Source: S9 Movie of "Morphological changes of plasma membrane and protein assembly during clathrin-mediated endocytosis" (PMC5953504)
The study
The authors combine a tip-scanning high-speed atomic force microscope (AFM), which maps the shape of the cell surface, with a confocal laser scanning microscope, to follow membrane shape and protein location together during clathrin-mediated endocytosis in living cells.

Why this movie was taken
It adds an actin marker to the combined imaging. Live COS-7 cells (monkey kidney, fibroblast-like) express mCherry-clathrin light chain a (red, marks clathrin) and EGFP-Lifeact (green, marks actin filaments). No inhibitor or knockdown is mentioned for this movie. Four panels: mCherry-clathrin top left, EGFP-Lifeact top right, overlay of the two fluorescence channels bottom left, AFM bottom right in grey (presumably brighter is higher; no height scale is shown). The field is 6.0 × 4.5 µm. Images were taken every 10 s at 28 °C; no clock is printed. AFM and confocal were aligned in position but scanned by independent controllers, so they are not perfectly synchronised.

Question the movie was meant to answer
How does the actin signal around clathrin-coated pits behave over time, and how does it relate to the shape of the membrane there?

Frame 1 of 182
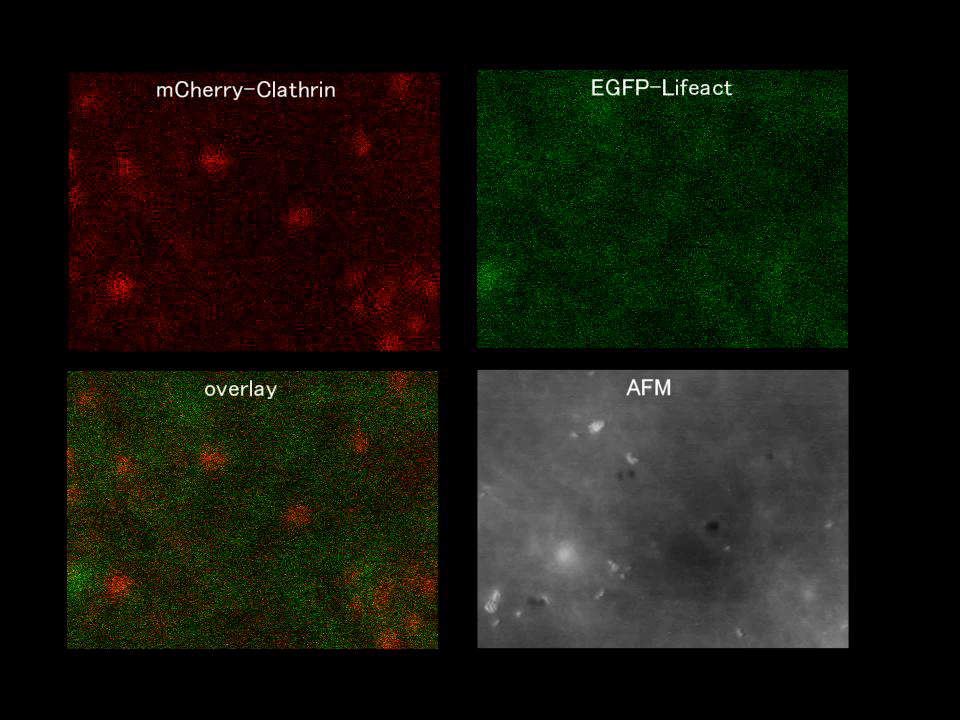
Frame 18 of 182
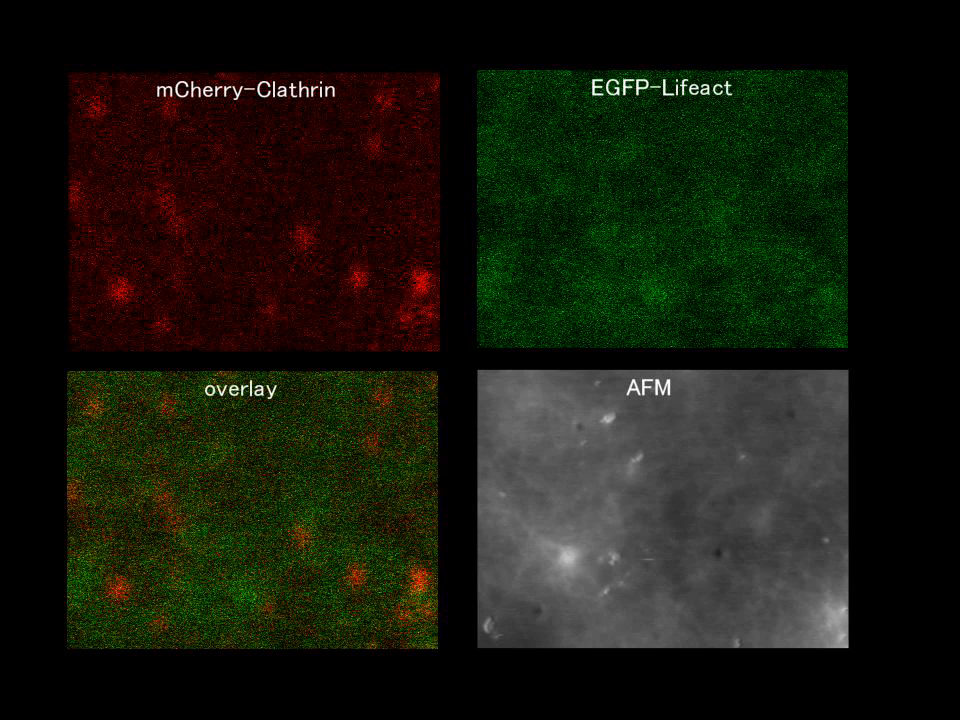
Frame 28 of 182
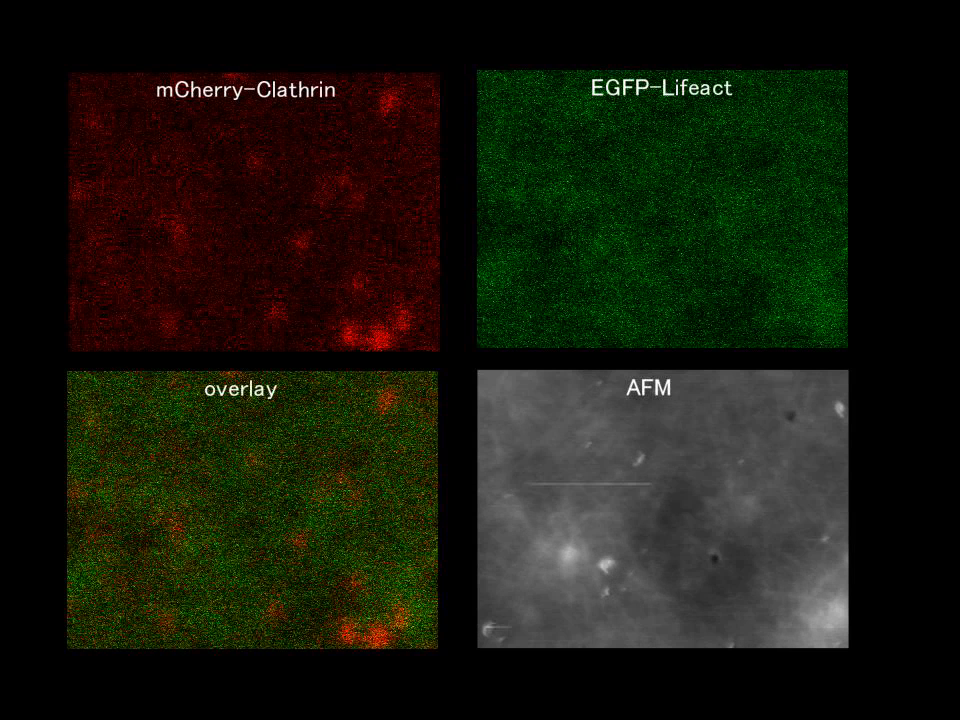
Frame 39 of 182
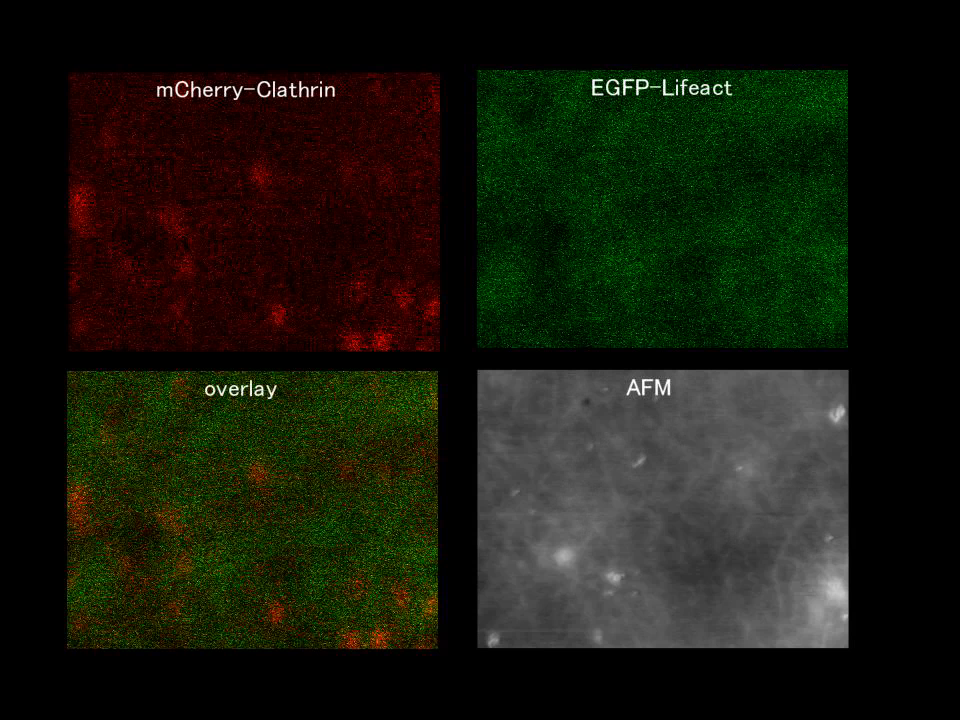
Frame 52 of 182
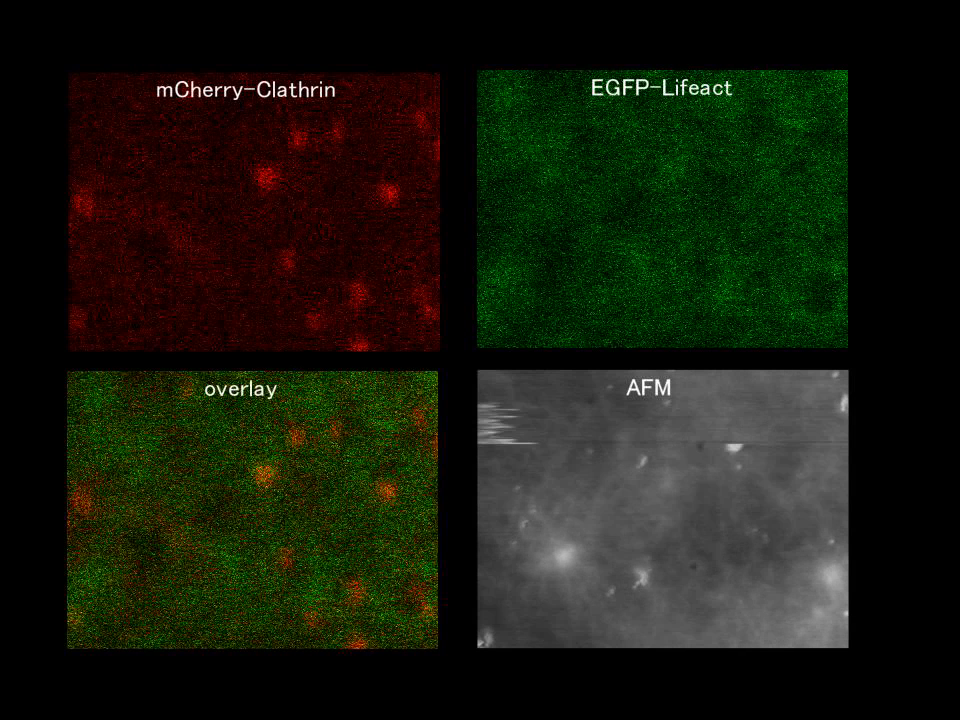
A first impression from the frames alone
Persistent surface landmarks converge over 30 minutes, so the cortex may be flowing or contracting locally. Seen by eye on the contact sheets: three small surface features can be followed through most of the movie and do not drift as one rigid sheet. The left-of-centre protrusion and the fold below it start more than 1.5 µm apart and end well under 1 µm apart. The left-of-centre and right-of-centre protrusions also move closer, by about a third. Meanwhile the fold moves away from the broad left bulge. A uniform stage drift or a single scale error would not produce convergence in one place and separation in another. Inference: the apical cortex flows or contracts slowly toward the centre, where a mobile bulge later settles, and it slides relative to what lies beneath. The notes treat the fold as remodelling in place and do not mention this. The fold also changes shape, so its centre is an imperfect landmark.

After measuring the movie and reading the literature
Cell-surface mesh slowly compresses as it drifts
Over 30 minutes the patch of cell surface drifted one way but slower on one side, squeezing it by about 1% of its area per minute; whether the cell or the scanning needle causes this is untested, and the most striking approach, that of a fold, was mostly the fold changing shape.

What cannot be settled comes first: no released movie has a fixed cell followed over time, a rotated scan, an AFM-off control or a myosin inhibitor, so the cause of the movement is untested.

The first reader saw three features drawing together. Two small protrusions do, from 1.79 to 1.14 µm, steadily. The fold is a poor witness. Its distance to the left-of-centre protrusion first grew, was still 1.44 µm near frame 145, and fell to 0.76 µm only in the last five minutes as its tracked centre shifted upward. A dot just beneath it closed on the same protrusion by 7% and did not separate from the bulge. The fold mostly changed shape, as ruffle-like protrusions do in S10 Fig.

Beneath this there is a measurable deformation. The fine mesh moves right and down at about (22,21) nm/min and slows from about 33 to 6 nm/min in x across the field. Its divergence is -9.0 nm/min/µm (CI -11.2 to -7.3), nearly 1% of area per minute, negative in 3 of 3 time windows; masking landmarks leaves -10.1. Landmarks agree in sign, with much scatter. An added strain was recovered correctly.

Compression appears in the untreated panels of 4 of 5 other movies; one shows none, and a dynamin-knockdown panel expands. One cell under jasplakinolide drifted almost rigidly, which argues against standing scan distortion, but it did not compress before the drug, so it says nothing about actin as the cause. In S1, clathrin scanned by the independent confocal showed the same shear sign and, on the coarser grid, compression, with wide intervals. That favours real movement of the sample there. In S9 itself, fluorescence did not confirm the x gradient.

Against a cell-driven flow: du/dx is negative in 9 of 10 panels, dv/dy in only 4 of 10. This preference for the horizontal scan axis suggests that the tip or scanner contributes. I put cell-driven flow at 50%, tip dragging at 33%, scanner creep at 12%, the rest unknown.

Sliding over deeper layers is not supported: clathrin and Lifeact share the mean drift.

The source treats drift as uniform, and its Lifeact figures are small crops around pits. Retrograde surface flow by fast AFM is already published, far faster, at the HeLa edge (PMC4348644), and decelerating cortical flow in Dictyostelium (PMC12849310). What may be new is a slow compression rate in this one cell, if the tip is excluded. The source's earlier cortical AFM study was not found and may cover it.

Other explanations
1. Fold remodelling, not transport: about 85% likely as the main cause of the fold-P1 approach and fold-bulge separation. For: late jump, non-monotonic distance, neighbouring dot moves -7% and 0%. Against: cannot explain P1-P2 or the mesh.
2. Scanning tip drags or gathers the soft surface along the fast axis: about 33% for the gradient. For: du/dx below 0 in 9 of 10 panels against dv/dy in 4 of 10; the jasplakinolide cell barely deforms, as a stiffer surface would; the source shows that drive amplitude changes mesh visibility (S4 Fig). Real surface displacement by the tip would also move clathrin, so a check does not exclude it. Against: S7 before has positive du/dx (+1.3, CI 0.2 to 2.6) at the same size and frame interval; S1 x velocity is non-monotonic across the field and S1 has strong shear; si-DNM2 expands.
3. AFM scanner creep or slow scale change: about 12%. For: same axis bias; S9 fluorescence does not confirm du/dx. Against: S7 after jasplakinolide is nearly rigid, S1 clathrin agrees in sign, no fading over 30 min.
4. Uniform stage drift alone: rejected for the gradient; may supply the mean.
5. Estimator bias: rejected at this size; du/dx and dv/dy each recovered an added -5.

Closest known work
Nearest: PMC4348644 (opened, passages), high-speed AFM of living COS-7 and HeLa; homogeneous retrograde flow of the HeLa surface at 14.7 nm/s, slowed by cytochalasin D. Same: lateral surface flow by AFM at 10 s per frame. Differs: leading edge, roughly 30 times faster, no strain map in the passages read.
PMC12849310 (opened, passages): detached Dictyostelium; cortical actomyosin flow slows from front to rear while attached beads stay put. Same: flow with a velocity gradient. Differs: organism, cell state; here features move roughly with the mesh.
PMC11465173 (opened, passages): same type of AFM on COS-7 cortex; filament orientation, no flow in the passages read.
PMC5953504 (source, opened). PMC5533874 (search opening only): protrusions on stem cells lasting 10-20 min. Ref 36 of the source was not found and is unread.
Left as new, if the tip is excluded: a slow in-plane compression measured in the mesh, about 1% area/min in this cell.

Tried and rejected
Uniform drift alone (gradient remains). Bright landmarks driving the correlation (masking leaves -10.1). Estimator bias (added-strain test). Fold as a landmark (its tracked centre jumps). Jasplakinolide as a drug effect: rejected, its pre-drug panel already lacks compression. Lifeact and clathrin as confirmation of the S9 gradient: mean drift agrees, x gradient does not. S1 clathrin as a check by an independent scanner: sign agrees, intervals wide. Gradient confined to scan edges: not seen in S9, where vx falls across the field.

